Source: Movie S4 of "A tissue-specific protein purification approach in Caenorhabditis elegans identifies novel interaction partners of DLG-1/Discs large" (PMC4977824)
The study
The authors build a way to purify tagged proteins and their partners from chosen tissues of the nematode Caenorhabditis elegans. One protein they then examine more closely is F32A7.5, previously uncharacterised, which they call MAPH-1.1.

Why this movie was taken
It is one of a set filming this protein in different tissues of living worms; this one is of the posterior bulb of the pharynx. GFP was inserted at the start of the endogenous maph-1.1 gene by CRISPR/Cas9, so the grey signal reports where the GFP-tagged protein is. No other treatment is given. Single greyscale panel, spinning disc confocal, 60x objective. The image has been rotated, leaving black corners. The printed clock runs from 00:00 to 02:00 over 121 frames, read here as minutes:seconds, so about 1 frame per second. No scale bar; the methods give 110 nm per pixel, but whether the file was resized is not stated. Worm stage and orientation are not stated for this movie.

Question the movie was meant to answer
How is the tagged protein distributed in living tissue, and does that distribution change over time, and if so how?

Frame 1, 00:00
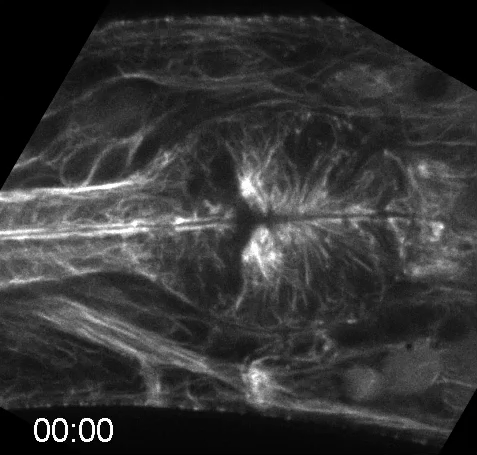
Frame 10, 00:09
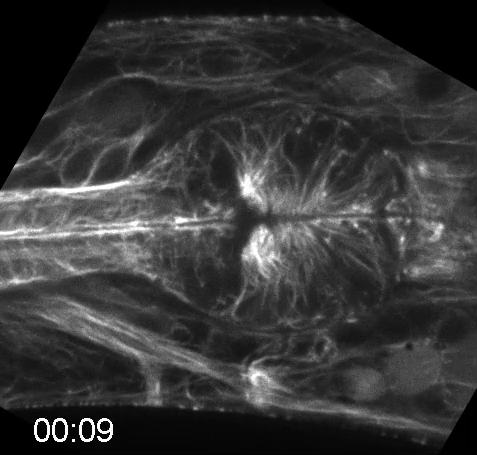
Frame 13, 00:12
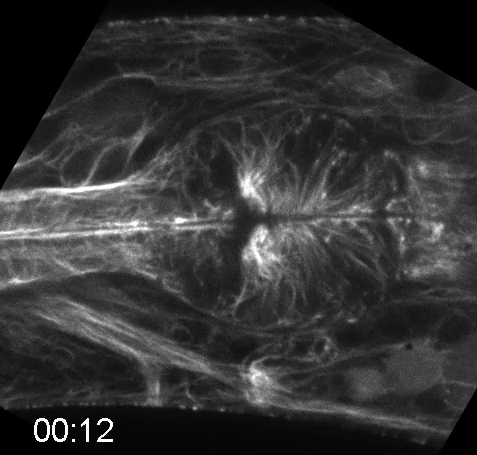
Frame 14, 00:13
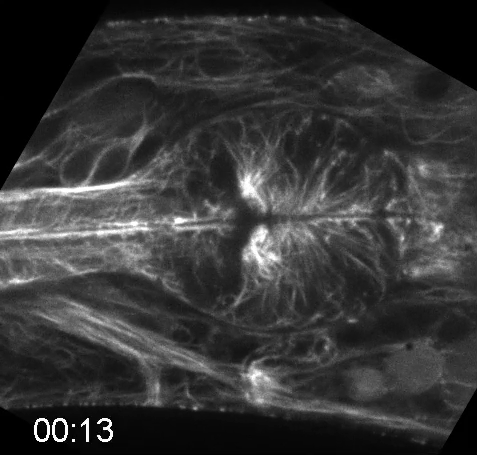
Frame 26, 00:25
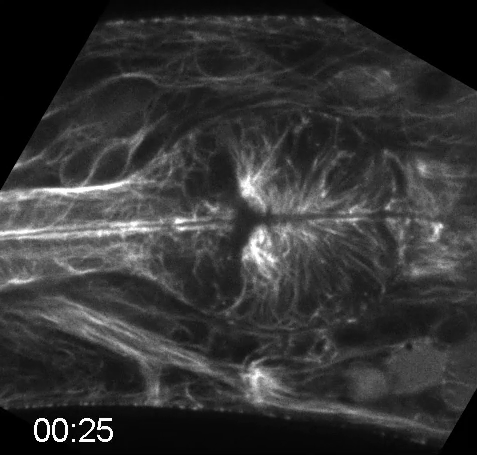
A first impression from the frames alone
One basal route is repeatedly lost and rebuilt in different shapes. Seen: a strand reaches the basal edge obliquely in frames 1-14, is a smooth curve by 26, an oblique basal remnant by 31-35, a forked strand by 42-45, faint and beaded by 51, a curved strand again around 62-63, beaded and wavy around 72, detached and then rejoined around 79-83. The basal landing place recurs while the shape changes. Inference: a local basal capture site, a membrane groove or a surviving seed filament may guide successive filaments. The return of connections from the basal side, with remnants staying at the basal edge, raises the possibility of filaments anchored or nucleated basally, which the apical-anchor reading does not predict.

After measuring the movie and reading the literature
A pharynx fibre thins and briefly detaches
A microtubule strand in a worm's pharynx that looked repeatedly lost and rebuilt is better described as one fading bundle with one firm break and return in 90 seconds, plus a few weak spells that may or may not be breaks, and nothing yet shows that it is built from its outer end.

What cannot be tested comes first: the movie has one focal plane and no polarity or minus-end marker, so neither the cause of the changes nor the direction of the filaments is shown.

The finding says that one route between the lower inner array and the basal edge of the bulb is repeatedly lost and rebuilt, and hints at a basal capture or nucleation site. The shapes it lists are real. A bright bar becomes a curve, a thin remnant, a fork with a small ring at its foot and a faint strand, then detaches, rejoins and breaks up.

'Repeatedly' is not established. A traced path joins array and edge in 74 of 74 frames 1-74, 0 of 6 in frames 75-80 and 8 of 8 in 81-88; start points elsewhere qualify in 6.3% of cases. That is one firm loss and return in 90 frames. Against full continuity, 6 of those 74 frames have a weak stretch, the path sometimes jumps sideways, and a fixed lane is interrupted near frames 16, 37-40 and 50-60. Up to three further brief breaks or sideways shifts are therefore possible. The recurring landing place is mostly one drifting foot, moving about 8 px, not a set of independent arrivals.

At the one firm event, the inner stub shortens from about 30 to 23 px, lengthens again to about 30 px by frame 86, and shortens to about 22 px by frame 91. That favours filaments held on the inner side, but it is one event, and frame 82 repeats frame 81 exactly at the rejoining. A second fibre was inconclusive: its basal and inner segments coexist before the gap fills. A basal spot persists in 15 of 15 sampled frames, so capture of arriving ends remains possible, though the spot sits on a continuous basal line.

Vacated positions are re-occupied in about half of cases within 20-30 s in muscle, hypodermis and this bulb, against 10-17% for control pixels; this does not separate regrowth from sideways movement. The source paper reports dynamic arrays with shrinkage, citing this movie, and measures only other tissues. The nearest result, with the same marker plus EBP-2 in epidermis, is that new microtubules largely grow along existing bundles (PMC7755398).

I conclude, at about 70%, that this is a thinning bundle with ordinary end dynamics and route re-use of a known kind. All that is left as new is one event in one pharyngeal strand.

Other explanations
1. Sway or tilt through the plane: about 40% as a contributor, 15% as the sole cause. FOR: one plane; sideways path jumps; rejoining coincides with a repeated frame and larger steps. AGAINST: array brightness and sharpness steady; the tip moves along the route in both directions.
2. Basal capture or attachment at the foot: about 10%. FOR: spot in 15 of 15 sampled frames. AGAINST: it lies on a continuous bright basal line, the foot drifts about 8 px, and there is at most one firmly independent re-landing.
3. Basal nucleation or minus-end anchoring: about 5%. FOR: basal remnants; in the one other fibre examined (edge x about 290), basal and inner segments coexist for about the first 30 s with a gap between them, which later fills, so a basal-first connection there is not excluded; PTRN-1::GFP is reported in the pharynx. AGAINST: the 1 firm return in this strand lengthens from the inner side. One event cannot exclude it.
4. Display, compression or bleaching artefact: under 3%, apart from the repeated frame.

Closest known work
Nearest, passages opened: PMC7755398. Same: GFP::MAPH-1.1, with EBP-2; new microtubules largely grow along existing bundles. Differs: larval epidermis. What is left as new: only that a similar pattern may occur in one strand of the pharynx, with one event.
PMC4977824 (source, passages opened): dynamic arrays with shrinkage; no regrowth or pharynx analysis.
PMC3932522 (passages opened): PTRN-1 stabilises microtubule foci in neurons and muscle and promotes polymerisation in neurites. Same: a stable focus might seed filaments. Differs: tissue, and labelled foci.
PMC4608005 (passages opened): NOCA-1/gamma-tubulin and PTRN-1 build non-centrosomal arrays; PTRN-1::GFP is in the pharynx. No pharynx dynamics in the passages read.
PMC6514414 (abstract opening only, not opened): gamma-tubulin and NOCA-1 at epidermal hemidesmosomes and junctions, where nucleation is suggested.

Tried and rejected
Tests needed but impossible here: polarity (EBP-2), minus-end markers at the base, and a z-stack. Landing clustering against a random model: not meaningful with about one independent re-landing; the only other fibre connected often enough (42% of frames) has landing IQR 9.0 px against 4.0. Direction of return in other fibres: tried on one (edge x about 290), inconclusive and partly against the inner-side reading. Rejoining speed: rejected, frame 82 repeats 81. First curved-route kymograph mixed strand and basal line, replaced by a check. Lane persistence by correlation is higher for this strand at 16 px (0.51 against 0.18 and 0.41 after 60 frames) but not consistently at 24 px. Reconnections after frame 98 (5 of 33 frames from 89 on) are too few and brief to count. Foot ring, 29-50: similar loops in muscle, not pursued.

